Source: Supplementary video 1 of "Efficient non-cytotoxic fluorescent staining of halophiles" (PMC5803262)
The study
The authors test whether MitoTracker dyes, cationic dyes normally used to label mitochondria in eukaryotic cells, can stain living salt-loving archaea and bacteria, and use them to look at cell morphology by confocal fluorescence microscopy.

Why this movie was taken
To check staining quality during a known treatment, removal of the halobacterial cell wall with EDTA. Hbt. salinarum (strain S9, an archaeon) was stained for 15 min with MitoTracker Orange CMTMRos (shown in yellow; 561 nm excitation), spun down and resuspended in buffer with 2 M NaCl, 27 mM KCl, 50 mM Tris pH 8.75, 15% sucrose and 15% glycerol. Recording began immediately after EDTA was added to the well (15 µl of 0.5 M into 150 µl). Single panel, focused slightly above the cover glass. Purple circles were added by the authors to point out events. Scale bar 20 µm; the printed clock is min:s, 00:00 to 09:58.

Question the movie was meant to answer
What happens to the shape of individual stained cells after EDTA is added, does it differ between cells, and can the dye be used to follow it?

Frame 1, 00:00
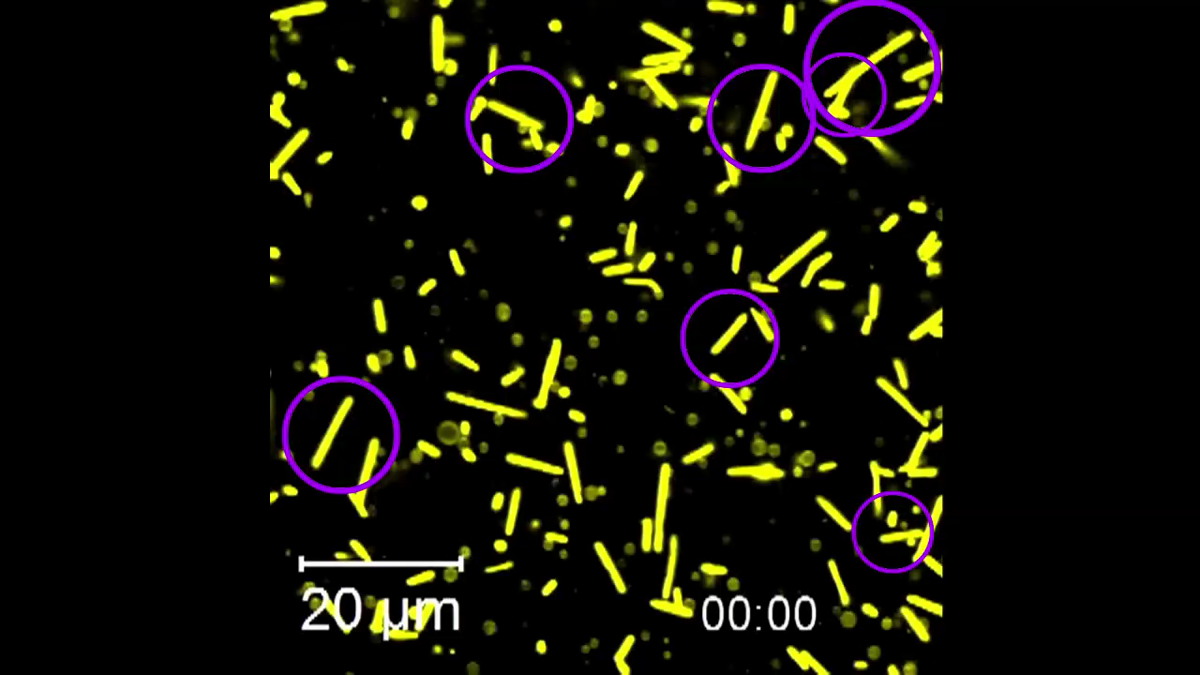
Halobacterium salinarum is a rod-shaped archaeon whose wall is essentially a single S-layer, a lattice of glycoprotein anchored in the cell membrane, with no peptidoglycan. From other work, this highly acidic lattice needs high salt and divalent cations, chiefly Mg2+, to hold together (PMC5329092, the same strain). EDTA, here about 45 mM after mixing, should strip those cations and loosen the lattice. The membrane would then be free to round up into a spheroplast, with sucrose and glycerol probably limiting osmotic bursting. The cationic MitoTracker is expected to accumulate in energized cells, drawn by the inside-negative membrane potential, and its chloromethyl group can bind thiols and help retain it. Signal therefore outlines cell shape but is not a live readout of potential.

At this moment most brightly stained cells are still rods, straight and evenly filled, from about 2 to 13 µm long and roughly 1 µm wide, so their walls still impose shape. The isolated long rods show no clear bulges, but one circled shorter rod already has a wide, knobbed end, which could be a polar bulge or an attached cell. The population is already mixed, too: many dimmer round bodies of 1–2 µm lie among the rods, some with a brighter rim. They may be spheroplasts or leaky cells produced by staining, spinning or the magnesium-free, lower-salt buffer, or by the first seconds of EDTA; some may be rods seen end-on. Such rimmed bodies are not apparent in the paper's movie of stained cells in growth medium, which favours a handling or buffer effect.

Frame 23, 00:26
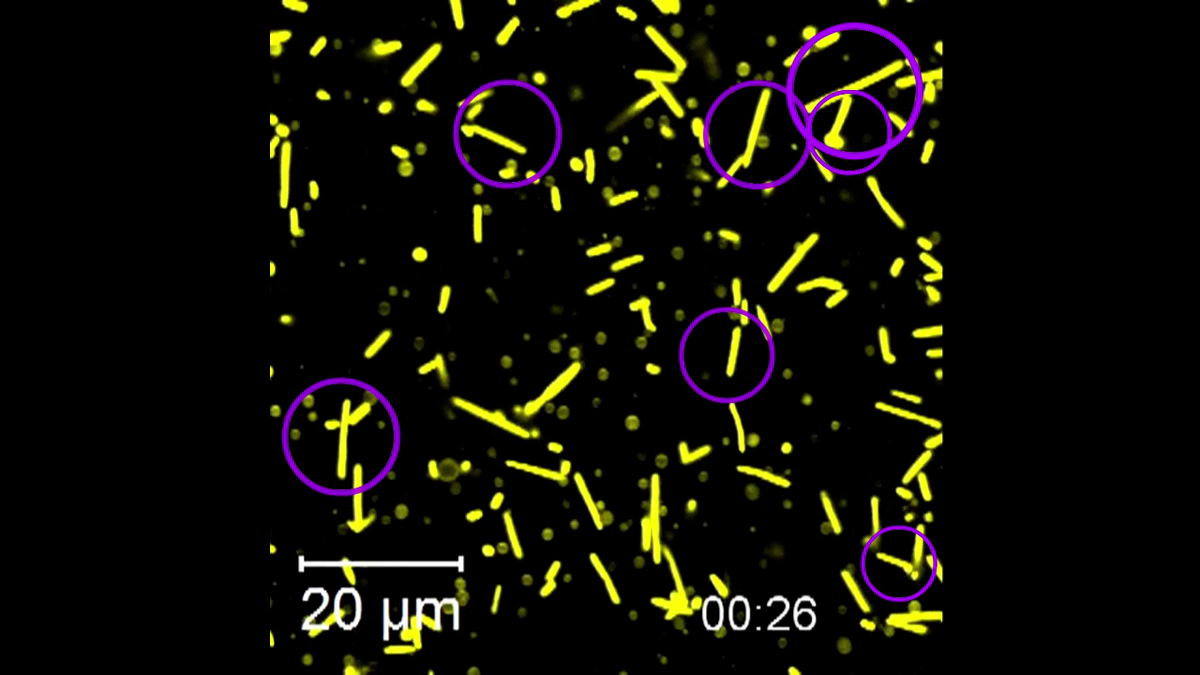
The walls of the long rods are still holding their shape 26 s into EDTA. The circled isolated rods remain straight, about 6 to 13 µm long, with no clear shortening or swelling. Chelation of free cations should be fast once mixed, so the lag probably reflects EDTA mixing through the well, Mg2+ leaving its sites, or enough S-layer contacts having to fail before the membrane can push outward. The frames cannot separate these.

What changes is position. The 6 µm rod turns by more than 30° and the long rod at the far left by about 25°, amounts that Brownian rotation could give, though residual flow or archaellum-driven swimming may contribute. Apparent V and T shapes form and separate as cells meet, so they are not branching. One circled rod keeps the knob at one end that it had at the start; it may be a polar bulge or an adhering round cell. The dim round bodies show no obvious increase, so most probably predate this interval.

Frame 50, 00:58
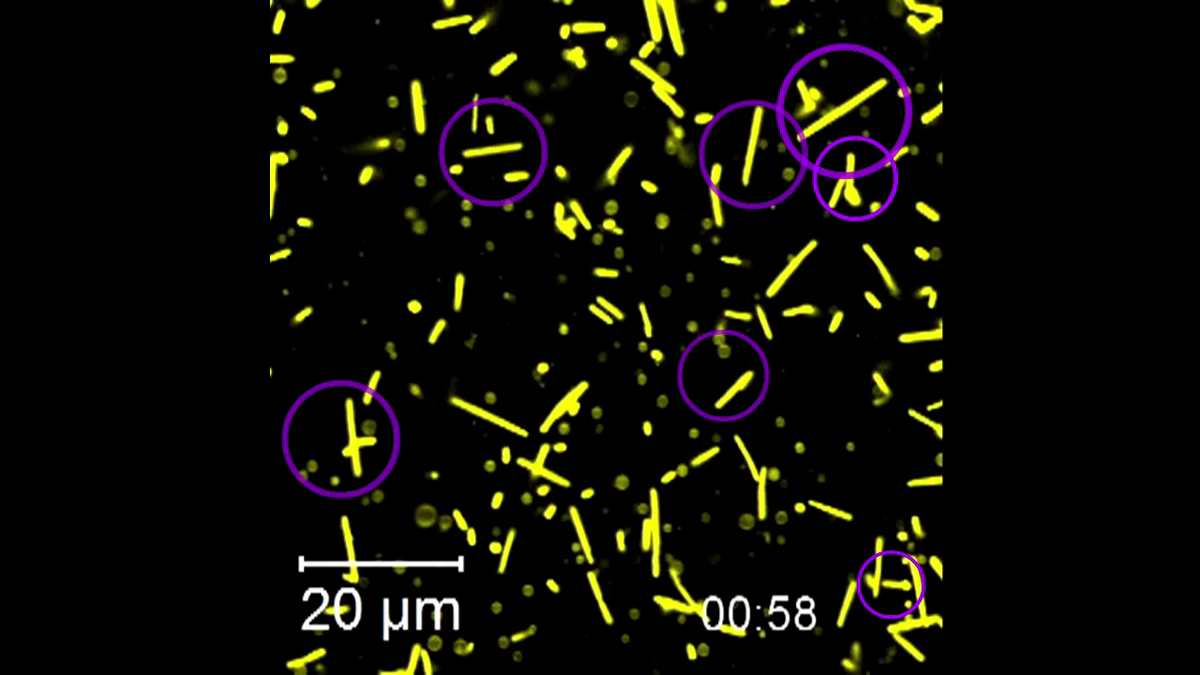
Nearly a minute into EDTA, the S-layer still holds the isolated long rods straight: none has clearly shortened, so any cation loss has not yet freed their membranes to round up. The first hint of change is in a shorter rod. The circled 4–5 µm cell in the crowded lower right shows a widened end from about 00:54, as it comes clear of the neighbour it had abutted, so a polar bulge may be starting there.

The knobbed rod is the other candidate for early wall failure. Its wide end stays with it through turning and drift, which supports a polar bulge or a firmly attached cell over a chance encounter, but the knob does not clearly grow. A small body reaches the end of the central rod by about 00:52 and moves off within seconds, so the thickening there is contact, not swelling.

Several rods turn one way and then back, which fits Brownian rotation better than steady flow; swimming remains possible. The dim round bodies show no obvious surge, and no bright rod is yet seen turning into one.

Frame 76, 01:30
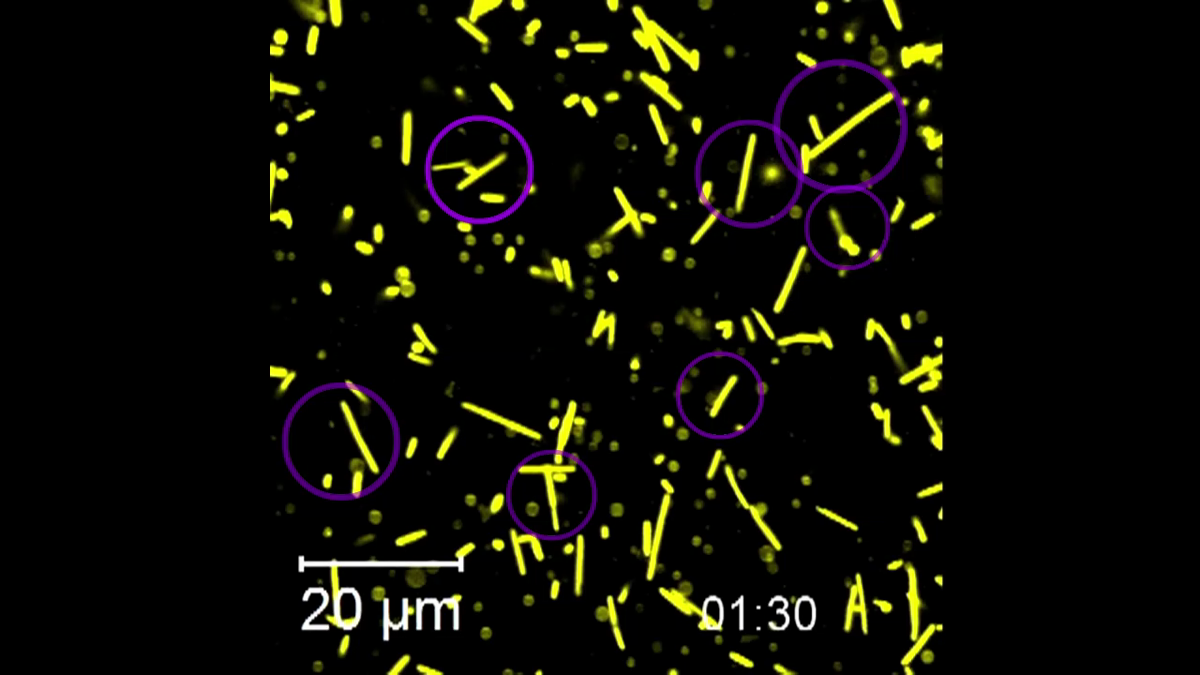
Most S-layers still hold their shape at 90 s. The isolated long rods keep their lengths within measurement error (about 6 to 13 µm), so chelation has not yet freed their membranes to round up.

One short rod, however, is now collapsing. The circled 4–5 µm cell in the crowded lower right carries a thick, club-shaped end by about 01:06, bends at about 01:10, and by 01:20–01:30 has drawn in to a pear-shaped body near 2.5 µm. The wide end stays in focus while the shaft shortens step by step, so simple tilt is not enough to explain it. Its lattice has probably opened at one pole, letting the membrane bulge there and draw in the rest of the cell. Crossing neighbours still hide some of the steps.

The knobbed rod's wide end now looks two-lobed. That fits an uneven bulge near the pole but also an attached short cell; its fading shaft is probably tilting out of focus. Contact clearly mimics swelling elsewhere: the far-left rod's cross-piece departs, and a short cell joins the longest rod's end.

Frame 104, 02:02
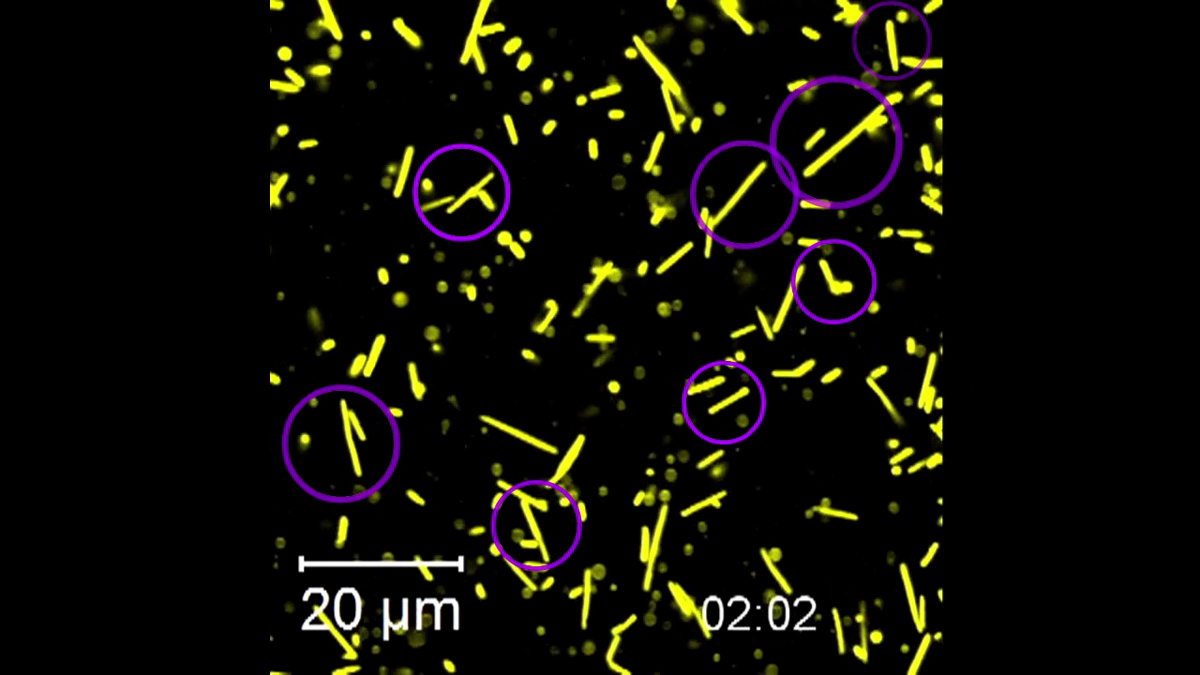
Two minutes into EDTA, one short cell has lost its rod shape while the S-layers of the isolated long rods still carry theirs. The pear-shaped cell in the lower right draws in its last stub by about 01:40 and is nearly round, roughly 45 s after its end first widened. It is the first conversion to a probable spheroplast that can be followed. The longest rod (about 13 µm), the two near 9–10 µm and the 5.5–6 µm rod stay straight and essentially keep their length while turning, so any cation loss in them remains below what lets the membrane round up. A newly circled rod of about 5.5 µm is also straight, and the dim round bodies show no clear surge.

The knobbed rod's shaft vanishes and returns twice while its wide end stays in focus. This confirms that the rod tilts and that its shaft was not collapsing. The wide end now sits at a sharper angle to the shaft, an L shape, which suggests a short cell pivoting at the pole; a wall-weakened, flexible end or a change of viewing angle could look similar.

The longest rod loses the short cell at one end and gains thickness at the other as neighbours meet it, so its T shape probably reflects contact, not bulging.

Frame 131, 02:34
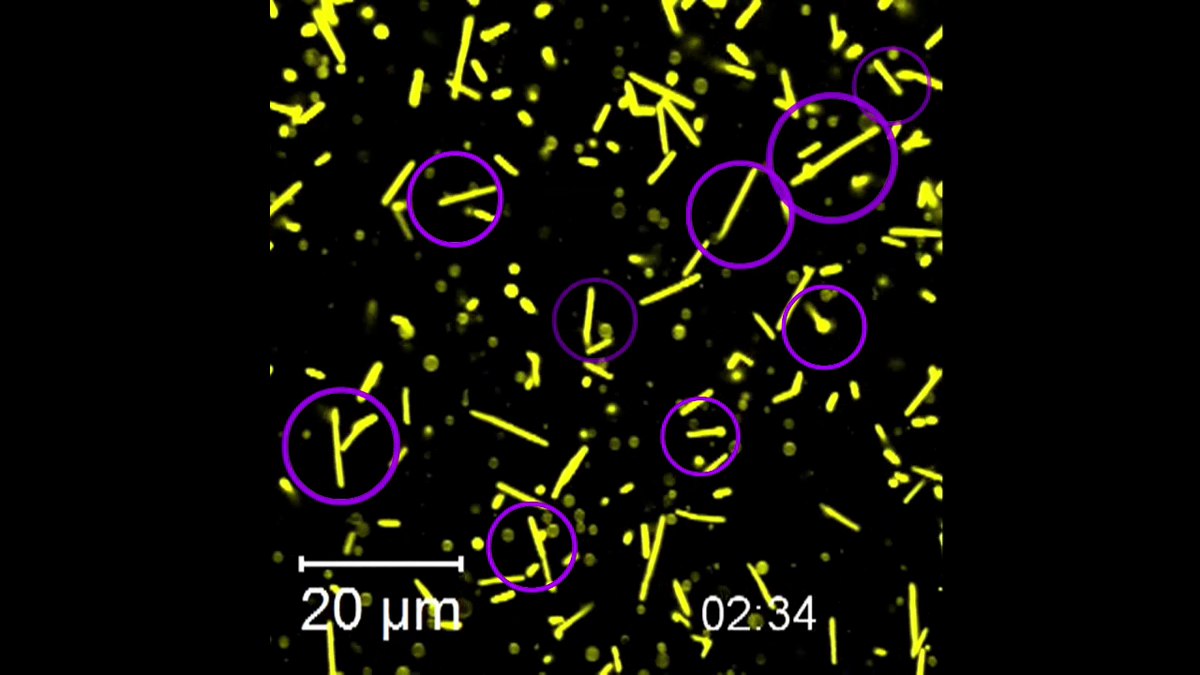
The isolated long rods still have walls stiff enough to impose shape at 2.5 min, while signs of local failure now appear at the poles of shorter rods. The knobbed rod loses its L shape by about 02:18 and becomes a lollipop: a compact ball nearly 2 µm wide on a straight shaft, kept while the cell turns. This shifts the balance toward my earlier polar-bulge reading, with membrane rounding out where the S-layer has opened while the lattice along the shaft still holds. A short attached cell seen end-on remains possible, and the shaft's renewed fading is probably tilt.

The isolated circled rod of nearly 6 µm starts the same change more plainly. From about 02:05 one end widens steadily, and the cell shortens from about 5.8 to 4.9 µm by 02:34 with nothing touching that end. Contact cannot explain this, so it is probably membrane bulging through an opened pole and drawing in the shaft.

Beside the longest rod, a V-shaped body becomes hooked, then compact and blurred. It may be a softened cell folding up, or two touching cells leaving focus.

The longest rod (about 13 µm), the 9–10 µm rods and the newly circled 7 µm rod stay straight. Such differences suggest that walls fail cell by cell.

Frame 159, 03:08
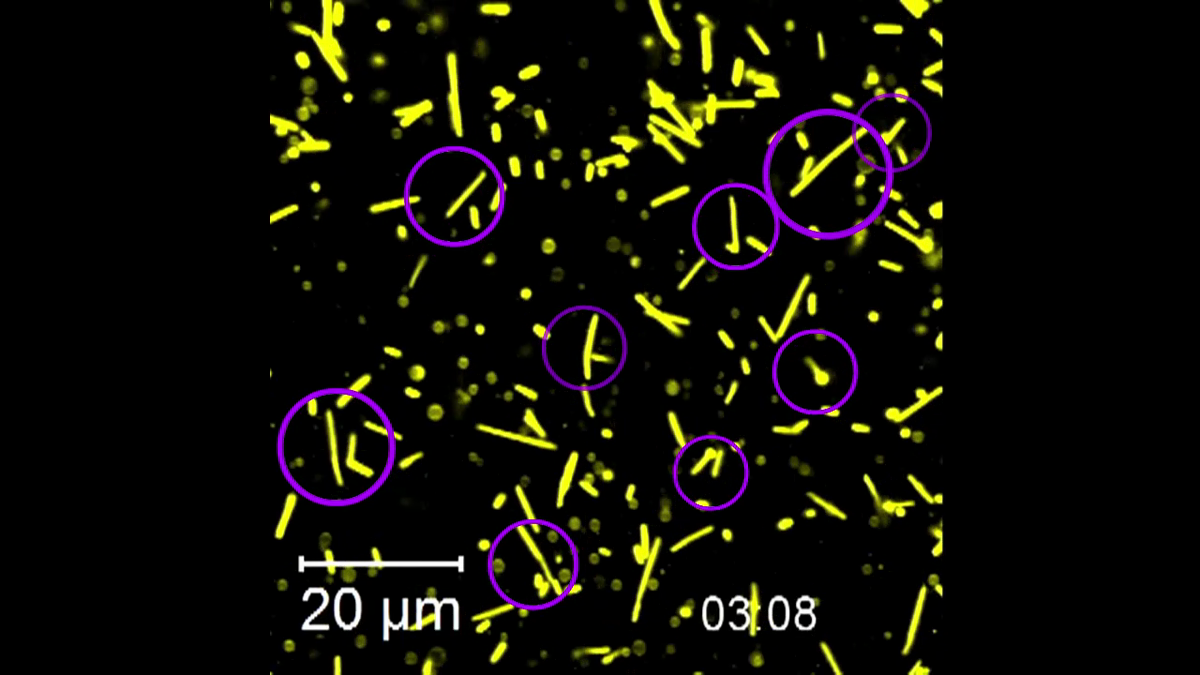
One long isolated rod now loses its stiffness at a single site, the clearest shape change so far in a long cell. The 9–10 µm rod beside the longest cell stays straight until about 02:50. By 02:56 it kinks roughly a quarter of its length from one pole, by 03:02 that end has folded into a hook, and by 03:08 only a short, blunt foot remains on a 6.5–7 µm shaft. The S-layer has probably opened locally as EDTA stripped its cations, letting the membrane fold and pull the end in while intact lattice holds the shaft. Two cells joined end to end and hinging at a division site could look similar at first.

Short rods follow another route, swelling at one pole without first bending. The rod near the longest cell's tip, clear of contact, grows a ball at one end from about 02:49 and shortens to about 4 µm. The central club-ended rod keeps its ball and shortens from about 4.9 to 4.2 µm by 02:55, before a neighbour slides alongside it. The knobbed rod keeps its ball on a shaft, but its L outline returns briefly, so viewing angle matters.

The longest rod (about 12.5 µm) and the far-left rod (9 µm) remain straight, supporting cell-by-cell failure.

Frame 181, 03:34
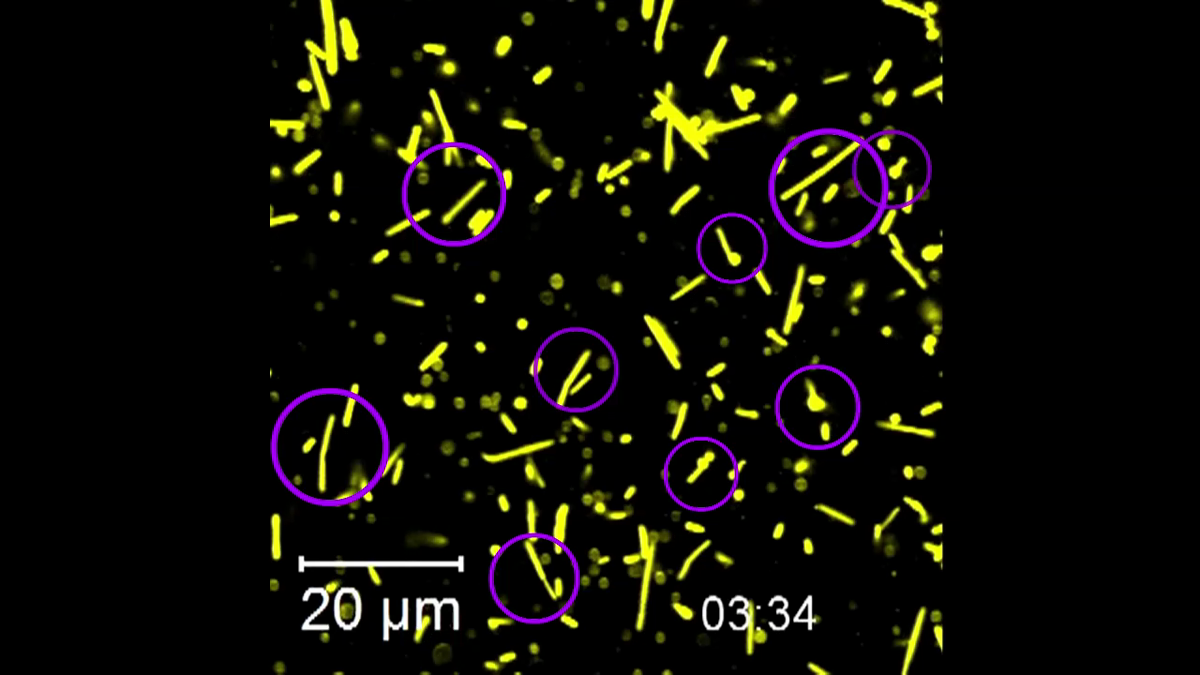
The rod that kinked last time has now resolved into a ball on a shaft, which strengthens the case for local wall failure. Its blunt foot rounds up by about 03:20 into a terminal ball near 1.5 µm wide, and the whole cell shortens from about 6.5–7 to 5 µm. Freed from the S-layer at that pole, the membrane probably takes the shape of least area for its volume, drawing in cell contents as the lattice opens farther along the shaft. Tilt could exaggerate the shortening, but not explain the lasting ball.

The club-ended rod near the longest cell's tip also shortens, to a two-lobed body of about 2.5 µm, probably a later stage. The older knobbed cell keeps its ball and a short, tapering shaft. The central club-ended rod keeps its ball and shaft after its neighbour parts, although a separate round cell reaches its wide end at about 03:30.

The longest rod sheds its side cell and stays straight, as does the 7 µm rod; the far-left rod bends slightly, possibly an early sign. The 8 µm rod near the scale bar is still straight but shows a narrow waist along its length from about 03:24, perhaps a division site or a thinned stretch of wall. Failure remains unsynchronized.

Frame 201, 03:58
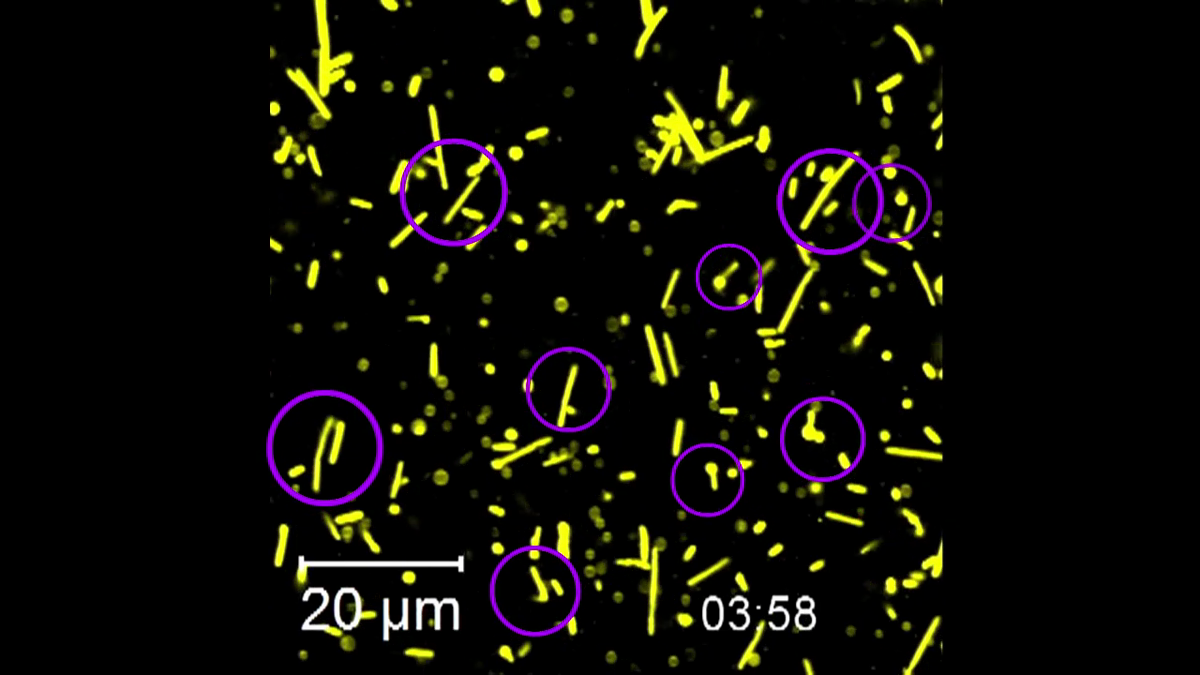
S-layer failure now runs from kink to sphere in different cells, supporting a cell-by-cell progression. The two-lobed body near the longest cell's tip draws in most of its last stub by about 03:50–03:58, leaving a nearly round cell about 1.5 µm wide. It has taken about 70 s from its first polar bulge to this probable spheroplast, although a stub pointing along the optical axis would be hidden.

A second long rod begins to buckle. The circled rod of about 8 µm near the scale bar is bent by 03:42 and sharply V-shaped by 03:46–03:56, with arms of about 4 and 2.5 µm. The bend forms exactly at the narrow waist it already showed while straight, so its lattice has probably opened at a pre-existing weak point; a division site between two daughter cells would also hinge there. Its shorter arm looks foreshortened at 03:58, probably by tilt. The earlier kinked rod keeps its ball while its shaft shortens to about 4.5 µm overall, partly perhaps by tilt. The central club-ended cell becomes a clear ball on a stalk, about 3 µm long.

The far-left rod's bend persists and sharpens, supporting early softening. The longest rod remains straight, and the central rod bends only slightly, if at all.

